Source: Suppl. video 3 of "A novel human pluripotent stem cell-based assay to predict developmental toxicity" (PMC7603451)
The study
The authors aggregate human induced pluripotent stem cells into embryoid bodies (EBs), one per well of a conical-bottom 96-well plate, steer them towards cardiomyocytes, and test how added chemicals affect contraction and EB size. Three lines are used (BIONi010-C, IMR90-1, IMR90-4).

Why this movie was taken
It is one of three example videos illustrating the assay's contraction scoring categories. On the last day of the assay (day 7) each EB is watched for up to 10 s and scored 0 (no movement), 1 (anything in between) or 2 (entire sphere contracts). The view is a single panel of light microscopy with no fluorescent marker, showing one EB in its well. The cell line, any chemical treatment, the frame interval and playback speed are not stated for this video. A red scale bar is at lower right; its length is not given.

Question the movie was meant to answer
Does this EB contract during the recording, and if so, how much of it moves?

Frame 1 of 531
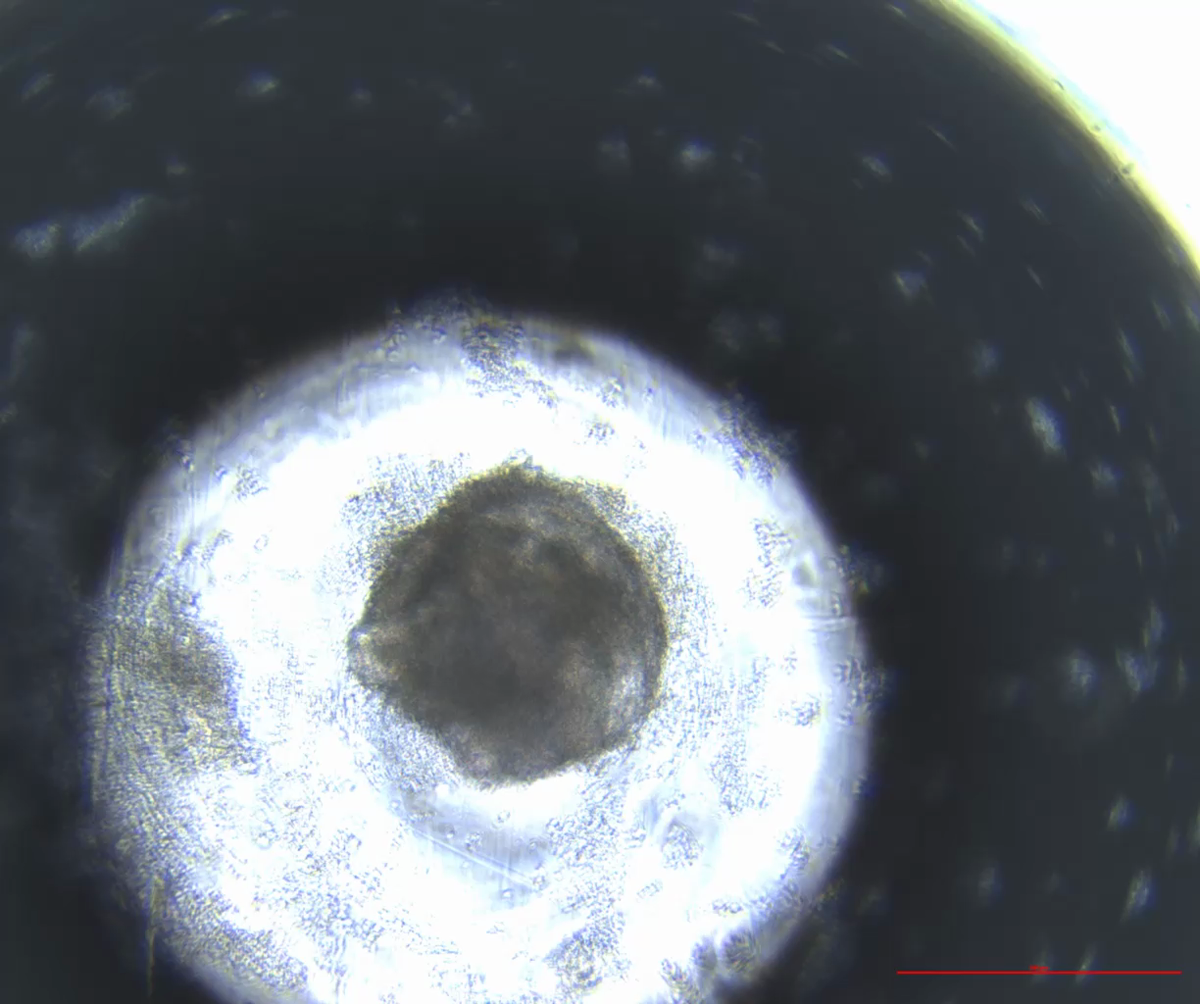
This embryoid body is a compact ball of what were human induced pluripotent stem cells, steered for seven days towards cardiomyocytes. In differentiations of this kind, timed signals, notably Wnt activation followed by inhibition, take cells through mesoderm to cardiac progenitors and then to immature cardiomyocytes that assemble sarcomeres. Those cells fire spontaneously: each action potential admits calcium, calcium lets myosin pull on actin, and gap junctions pass the excitation on to neighbours. How much of the sphere moves should therefore reflect how many cells became contractile and how well they are coupled, which is why a toxicant that disturbs differentiation can show up as lost or partial beating.

Here the cells have held together as one dense, roughly spherical tissue, thick enough to block most of the transmitted light. A few paler patches near the margin suggest thinner or looser regions, possibly small cavities, and the outline bulges slightly on one side. The grainy material around it is probably shed cells and debris, common in such cultures, and does not by itself indicate toxicity. Without markers, cardiomyocytes cannot be told from other cell types, and one still frame cannot show whether the tissue is resting, contracted or unable to beat. The test is whether the margin and internal texture shift rhythmically, locally or throughout.

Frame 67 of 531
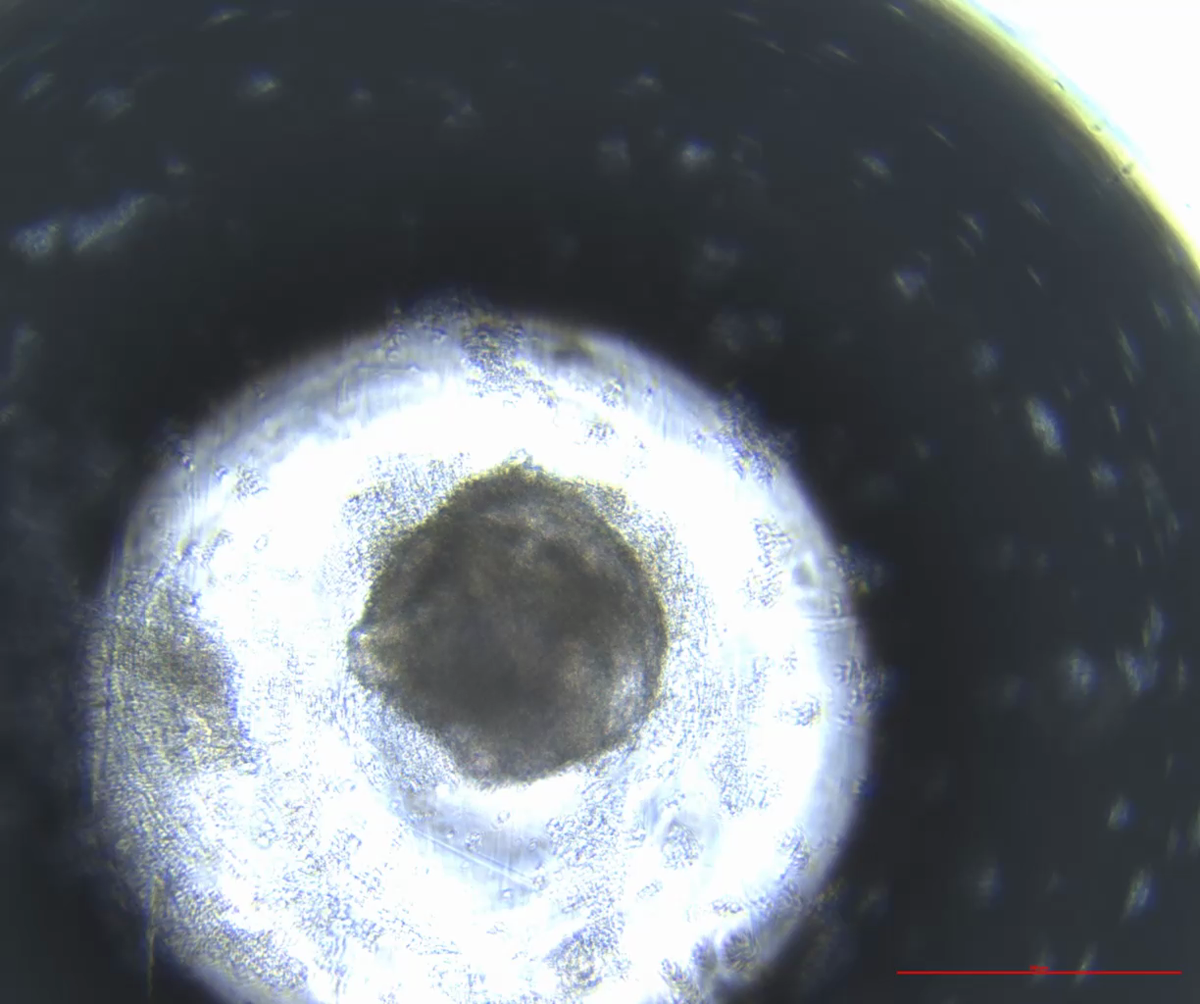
The embryoid body beats once in this stretch, but only in part: the side bulge and the tissue just beneath it jerk and recoil while the far side barely moves. The bulge rests until about frame 46, shortens abruptly from frame 47, is fully displaced by frame 51, has half relaxed by frame 57 and is almost back by about frame 63. Its inner flank slides along the margin by roughly 0.5 to 1% of the body's diameter, and the shed cells packed on the neighbouring shoulder are pushed along with it and then return.

A fast upstroke with a slower recoil is what a calcium-triggered twitch looks like: myosin pulls quickly, then force fades as calcium is pumped back into stores. So a group of cells here has probably become working cardiomyocytes, firing spontaneously. If the whole clip spans the assay's 10 s window, the twitch lasts about 0.3 s. One event is not yet a rhythm, but it already argues against score 0.

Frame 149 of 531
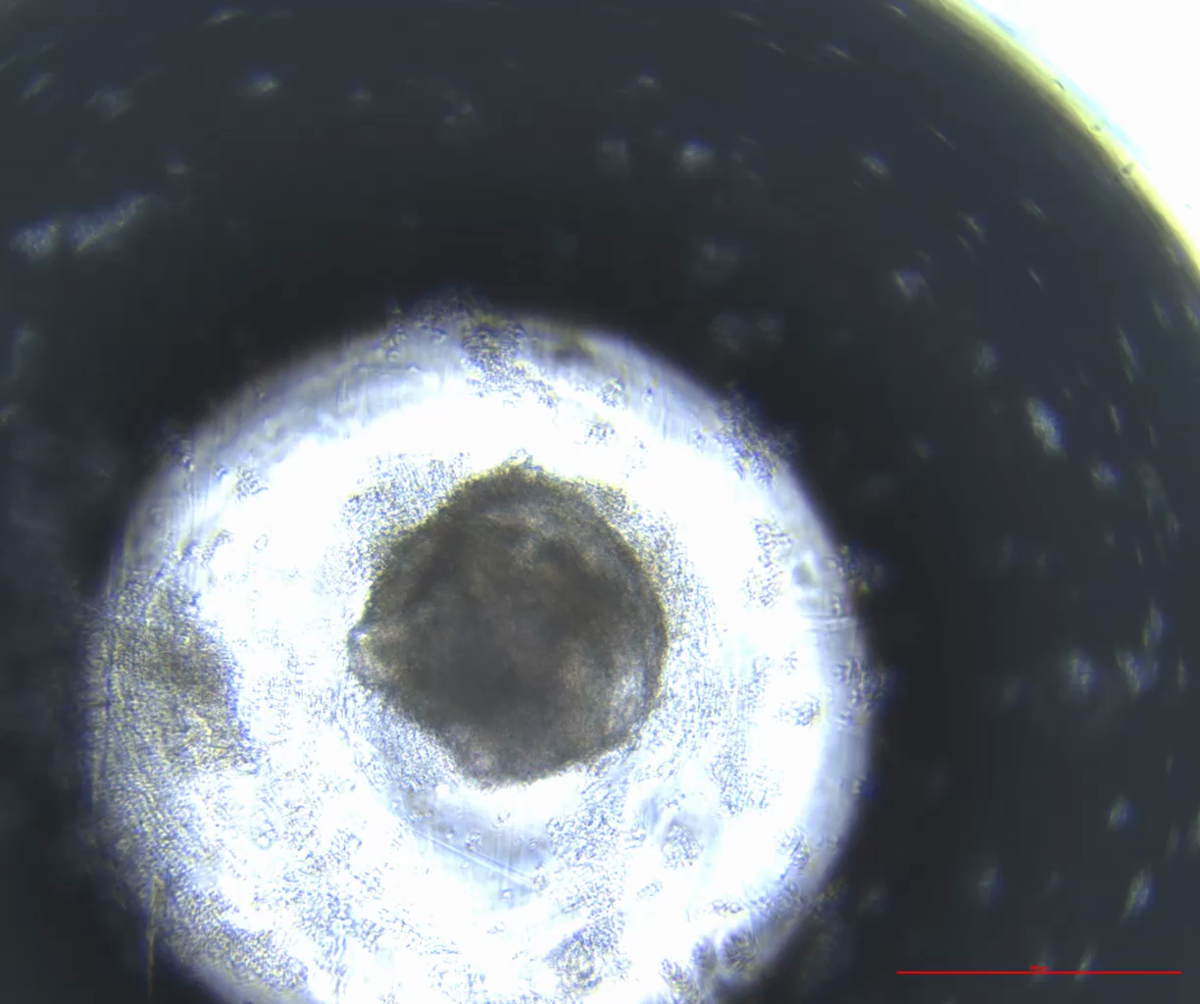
The bulge rests for almost this whole interval, the quiet phase between two twitches, and starts to shorten again only in the last frame. The slight change in its texture at frame 149 is the first instant of a new upstroke, since it appears within a single frame at the site that twitched before, while the rest of the margin and the well wall stay unchanged.

The gap from the first onset to this one is about 102 frames, or roughly 1.9 s if the clip lasts about 10 s. A pause that long is normal for immature human cardiomyocytes: single cells and clusters made from induced pluripotent stem cells have been recorded at rates from about 12 to over 60 beats per minute [PMC3984432]. During the pause the tissue holds its resting shape with no tremor or slow tightening, so the contractile cells relax completely between beats.

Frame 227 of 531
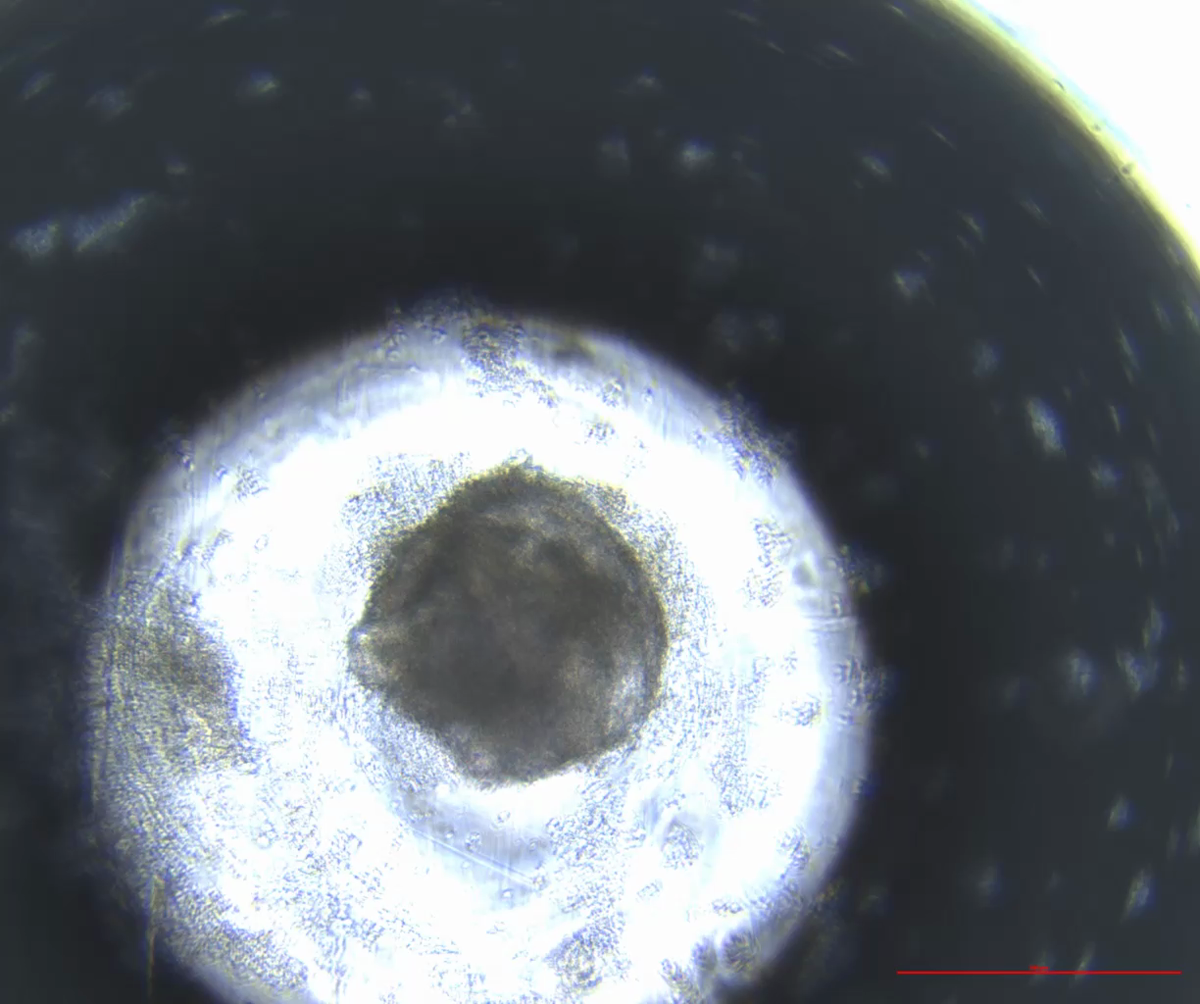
The bulge completes a second twitch and then rests. It reaches full shortening by about frame 153, is half relaxed by frame 161 and nearly back by frame 168, almost the same course as the first beat. The movement is confined to the same place: the bulge and the tissue beneath it shift along the margin, shed cells on the adjoining shoulder ride with them and return, and the opposite side of the sphere is only faintly rocked.

Repetition at one site with the same shape and direction makes spontaneous cardiomyocyte contraction the best explanation and rules against debris drifting or a knock to the plate, which would move the well wall too. Within the patch the cells must be coupled well enough to shorten together. Beyond it, the tissue either holds few contractile cells or does not receive the excitation. This fits score 1, with only part of the sphere contracting.

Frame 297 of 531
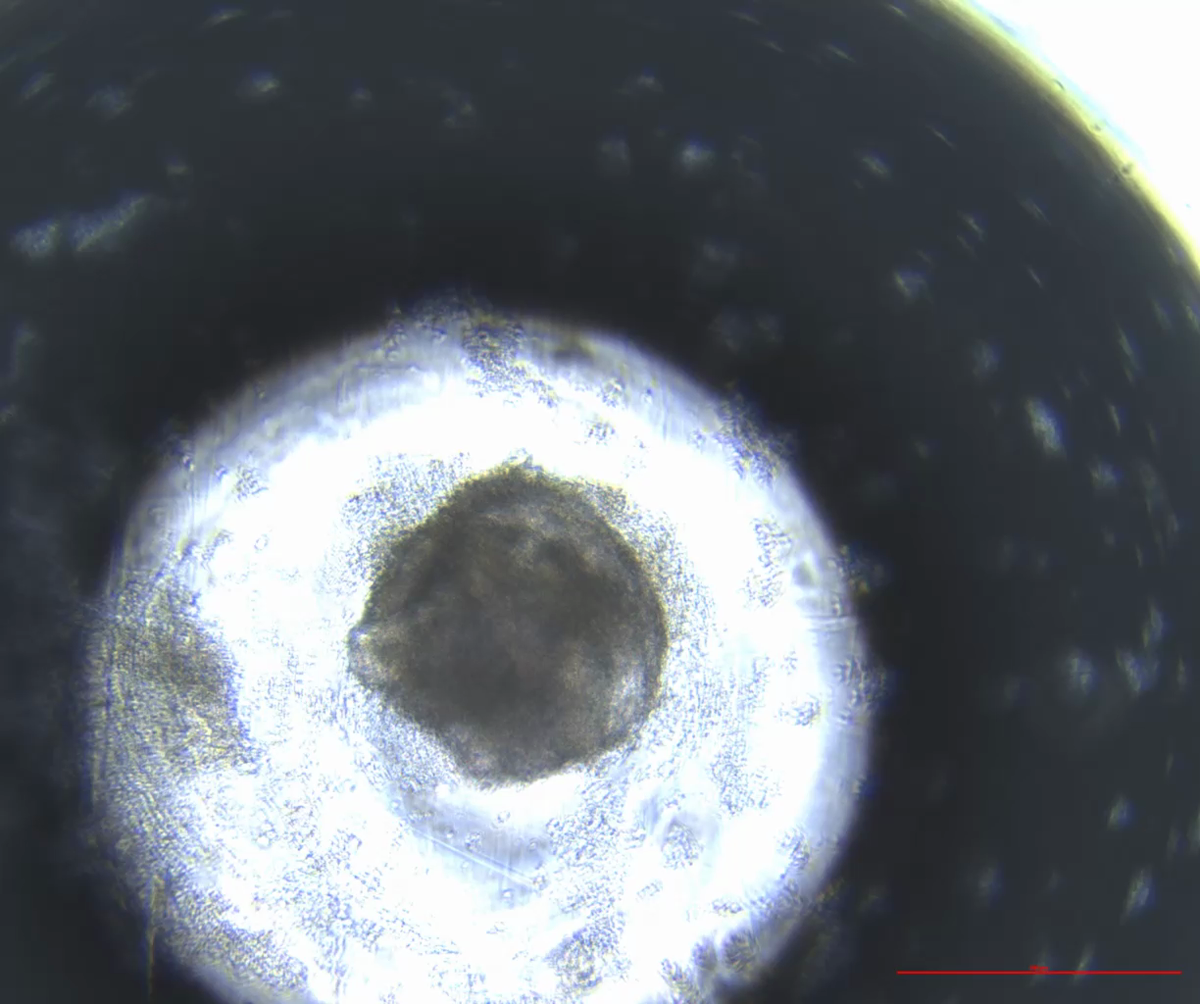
A third twitch passes through the bulge, beginning near frame 249, peaking by about frame 252 and almost fully relaxed by frame 268. It starts about 99 frames after the second, close to the earlier gap of about 102, so the patch is now beating rhythmically. If the clip lasts about 10 s, that is a beat every 1.9 s or so, roughly 32 per minute.

Such regularity suggests one dominant pacemaker site, where immature cardiomyocytes drift back to threshold on their own after each beat. The extent has not grown: about a quarter of the visible tissue shifts clearly, centred on the bulge, with the adjoining shed cells pushed along and released. No second focus fires elsewhere, and the contraction does not spread further from beat to beat. Stable amplitude also argues against fatigue or a failing rhythm. Score 1 is well supported.

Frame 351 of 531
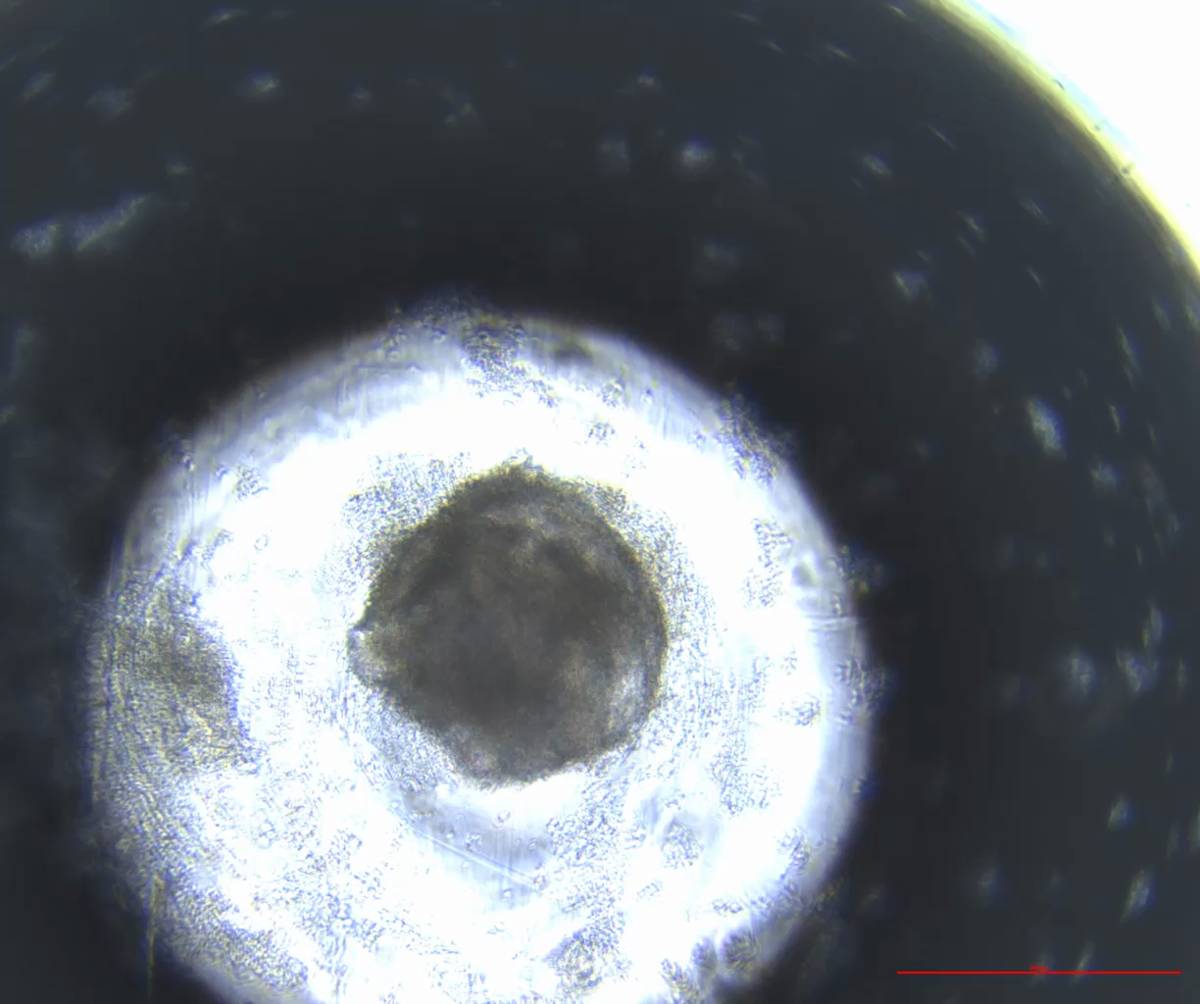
The bulge begins its fourth twitch and is still strongly shortened when the interval ends. After a long rest it moves from about frame 344 and reaches its greatest displacement near frame 349, so its altered shape and contrast at frame 351 show tissue caught just after peak contraction. The rest of the margin holds its place, and shed cells against the neighbouring shoulder are pushed along as before.

The onset comes about 95 frames after the third, so the pacemaker keeps nearly the same pace, perhaps slightly faster. Four beats of similar size in one place show that excitation repeatedly reaches the same cells and stops at about the same boundary. A patch of cardiomyocytes bordered by non-cardiac or poorly coupled tissue would behave this way, though the movie cannot distinguish those two.

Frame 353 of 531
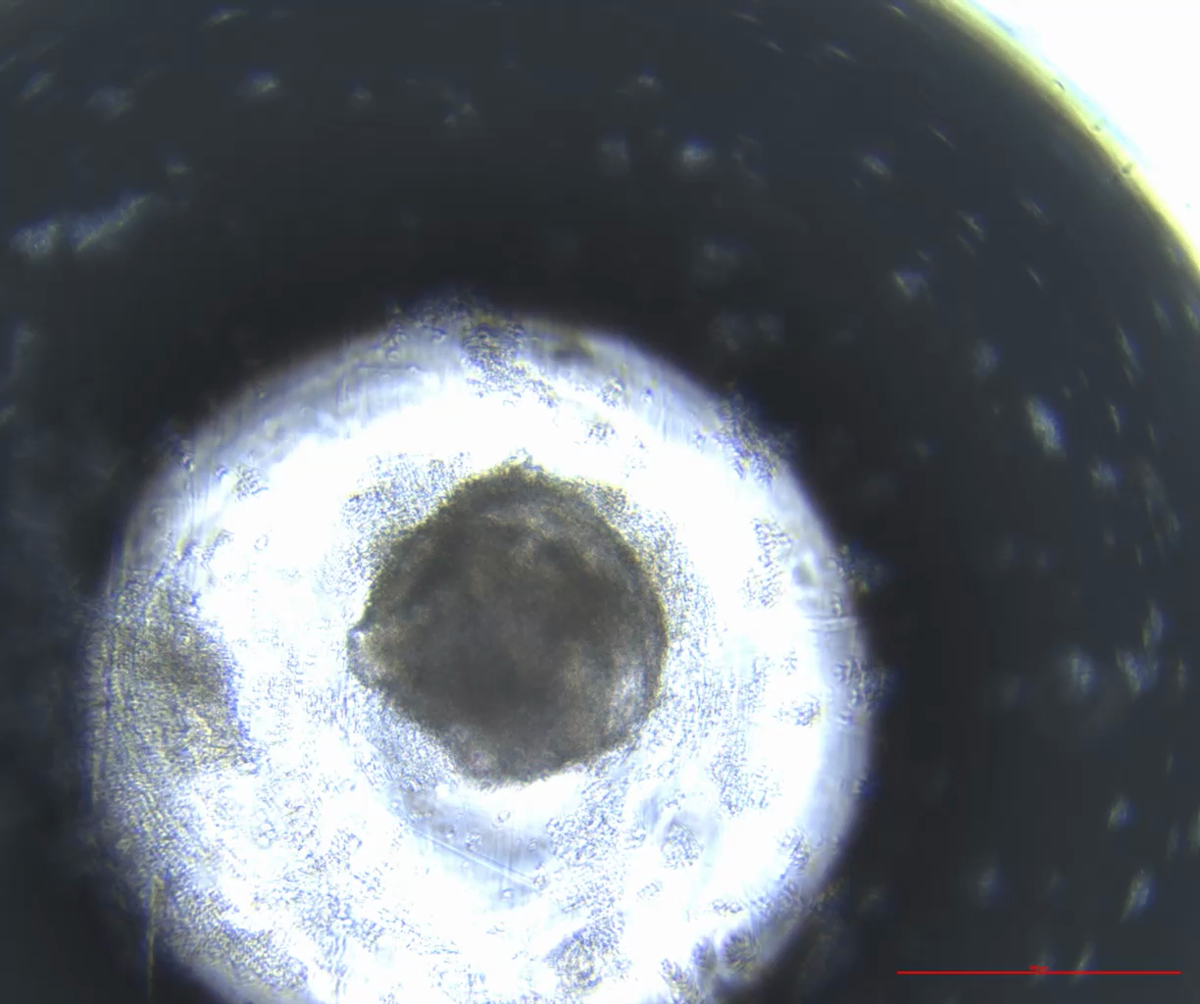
The bulge is relaxing from its fourth twitch. Its displacement falls by about a quarter over these frames, and the shed cells pushed up on the neighbouring shoulder are already sliding back, while the far side of the sphere stays still.

This is early recoil: as calcium leaves the cytoplasm, cross-bridges let go and the surrounding passive tissue springs the patch back to its resting shape. The return is gradual compared with the abrupt upstroke, as expected when relaxation waits on calcium removal. Seeing it frame by frame makes a random change in image contrast unlikely.

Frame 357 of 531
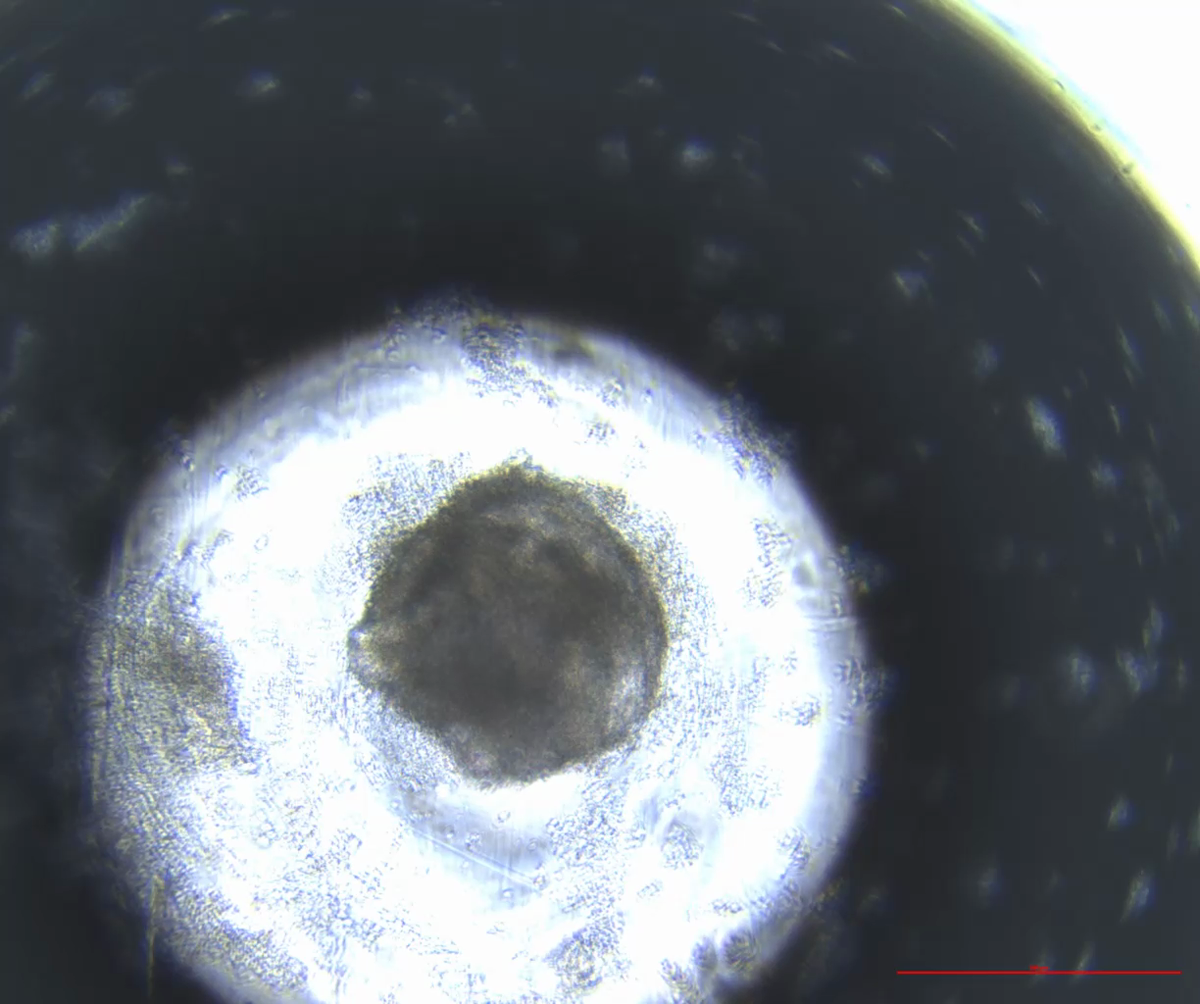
The bulge continues to relax, passing the halfway point of its return at about frame 356. The shed cells beside it have nearly reached their resting places, slightly ahead of the bulge itself, and the rest of the sphere shows no matching movement.

The patch therefore lengthens smoothly, with no second shortening superimposed on the recoil. That fits a single, orderly excitation of the whole patch and gives no sign of an early extra beat. If the clip lasts about 10 s, half relaxation comes roughly 0.13 s after peak shortening, fast but plausible for a small group of immature cardiomyocytes; a longer clip would lengthen it in proportion.

